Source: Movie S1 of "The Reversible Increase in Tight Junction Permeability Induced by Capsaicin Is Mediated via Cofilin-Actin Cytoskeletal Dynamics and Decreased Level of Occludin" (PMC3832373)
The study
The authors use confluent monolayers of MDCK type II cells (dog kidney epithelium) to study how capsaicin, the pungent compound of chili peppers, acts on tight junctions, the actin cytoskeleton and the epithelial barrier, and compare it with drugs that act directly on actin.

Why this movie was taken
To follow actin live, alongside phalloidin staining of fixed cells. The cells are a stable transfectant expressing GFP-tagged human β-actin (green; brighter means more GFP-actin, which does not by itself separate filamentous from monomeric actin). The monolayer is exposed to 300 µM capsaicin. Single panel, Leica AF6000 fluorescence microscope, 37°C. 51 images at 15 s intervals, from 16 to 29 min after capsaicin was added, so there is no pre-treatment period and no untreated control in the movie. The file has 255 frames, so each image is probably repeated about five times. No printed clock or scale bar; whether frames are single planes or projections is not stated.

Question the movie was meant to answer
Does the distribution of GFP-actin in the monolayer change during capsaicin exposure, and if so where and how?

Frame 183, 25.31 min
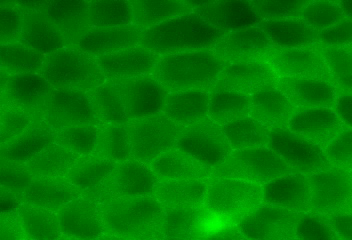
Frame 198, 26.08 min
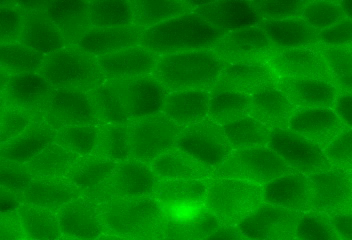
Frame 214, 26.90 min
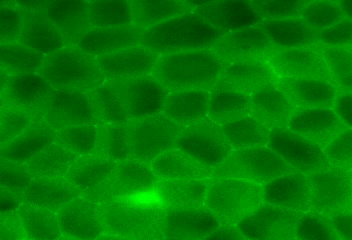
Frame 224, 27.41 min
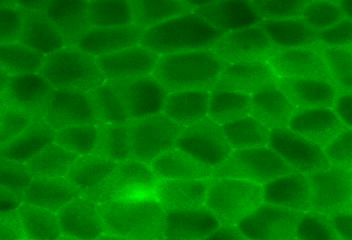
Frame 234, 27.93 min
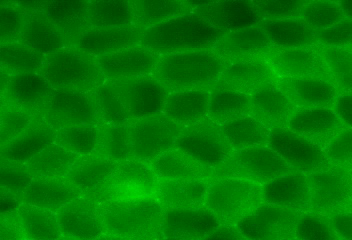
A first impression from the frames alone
Corner actin gains late over two-cell borders, after the first bright contact has faded. From about 25.3 min many meeting points of three or more cells become distinct GFP-actin puncta, while the borders between them change little and every belt stays traceable. The change holds to the end and survives brief blurs. My notes measured a gain at about four in five of 66 corners. It matches the corner-weighted actin reported for fixed, capsaicin-treated MDCK II cells. The live sequence suggests a late onset instead of a steady drift. One guess is that actin on two-cell belts turns over while corner anchorages keep or capture filaments. A slow focus descent could also sharpen the corners, since artificially softening the late images largely restored the earlier look.

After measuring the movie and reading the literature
Actin dots at cell corners brighten late
In one field of kidney cells treated with chili-pepper capsaicin, 54 of 75 measured cell corners gained actin signal relative to the edges between pairs of cells after about minute 25; the source paper already reports this corner-versus-edge difference but not the timing, and a shift of the focal plane cannot be ruled out.

What cannot be tested comes first: this is one field, with no vehicle control, no z-stack and no other movie, so neither capsaicin as cause nor any mechanism can be checked here.

Capsaicin loosens MDCK tight junctions and, in fixed cells, leaves actin rich at points where three cells meet and poor along two-cell borders. The question was whether the live sheet shows a late corner gain beyond refocusing.

The gain is there. Cells were outlined on a time-averaged image, and 75 corners and 193 border sites off the path of the bright body were measured alike. After about 25 min, 54 of 75 corners gain relative to borders, while borders are at chance (100 of 193); large gains occur in 33 of 75 corners and 11 of 193 borders. Corners far from the body also gain, and a break at 24.9 min fits much better than a straight trend. Twenty-one corners do not gain.

The order is informative but modest. Borders and interiors dim together from 22 to 25.5 min; corners then recover to their 20-23 min brightness while borders stay low. Onset timing is less tight than it first looked: strongly gaining borders cluster as strongly gaining corners do (5 of 11 against 15 of 33). Without that selection, 28 of 49 up-stepping corners step at 25-27 min, against 26 of 103 borders.

Focus is the main rival. Early sharpening raised corners and borders together; after 25 min corners rose 1.36-fold and borders 1.08-fold. Blurring late images to match borders does not recreate the corner-to-border ratio of any window between 19 and 25 min. It does recreate that of 16-17.5 min over all sites, simple peak contrast is largely restored by blur, and corners that sharpened early gain more late. Change off the corners at onset does not resemble the early sharpening, yet some interfaces shift slightly. A plane or height shift that favours tall corner structures remains open.

The paper reads this very movie as corner gain with border loss and quantifies it in fixed cells. Its fixed series shows corner dots by 15 min, with cofilin activated by then, so the 25 min rise is either slower behaviour of this live field or partly imaging. PMC5797179 reports the fixed pattern again. Five searches turned up no live time course.

Verdict: observation confirmed in 54 of 75 corners; effect already in the source; only the delay is unreported, on one uncontrolled field. That border actin turns over while corners hold filaments is close to the authors' view and is untested by this movie.

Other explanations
1. Plane or cell-height shift that brings tall corner actin into focus: about 30%. For: interior and off-path signal fall over 22-25.5 min just beforehand; some interfaces shift 0.2-0.4 px from about 25.4 min; the early-gain correlation. Against: no spike in non-corner change at 25-26 min and no correlation with the early change pattern off the corners. Not excludable without z-stacks.
2. Uniform refocusing alone: about 12%. For: visible sharpening early on and fading speckle on some cell tops, peak-contrast blur, the 16-17.5 min blur match. Against: border fine structure barely rises after 25 min, and matched blur fails for all three windows between 19 and 25.25 min. The speckle fading was not confirmed: the interior measure is flat or slightly rising.
3. Bright body as trigger (enters about 24 min): about 5%. Timing fits; neither gain (rho -0.15, p=0.21) nor onset depends significantly on distance.
4. Bleaching or display scaling alone: about 3%. It would not raise 52 of 75 corners in raw signal while borders fall.

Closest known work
Nearest: PMC3832373 (opened; the source): same corner gain and border loss, read from this same movie and quantified in fixed cells. Left as new: only the within-movie timing (late rise near 25 min, after border and interior decline). PMC5797179 (passages opened): same fixed-cell actin pattern at 45 min with capsaicin and compounds 2 and 4, cofilin dephosphorylation within 10 min; no live actin time course in the passages read. Seen only as search openings: PMC5241865, PMC11888364, PMC6901426.

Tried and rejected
Steady drift of the mean: rejected. Corner picking from late frames: avoided. Local-maximum bias: border sites measured identically do not gain. My own first claim that corners start within a minute of one another: withdrawn after the border selection control. Uniform blur: fails for 19-25 min, but matches 16-17.5 min over all sites. Haze mixing leaves the ratio nearly unchanged. Spread from the body: no significant distance dependence. Speckle as focus clock: seen by eye, not confirmed by measurement. Patch-wise blur fits: inconclusive. A check failed on a software argument and was redone as a check.

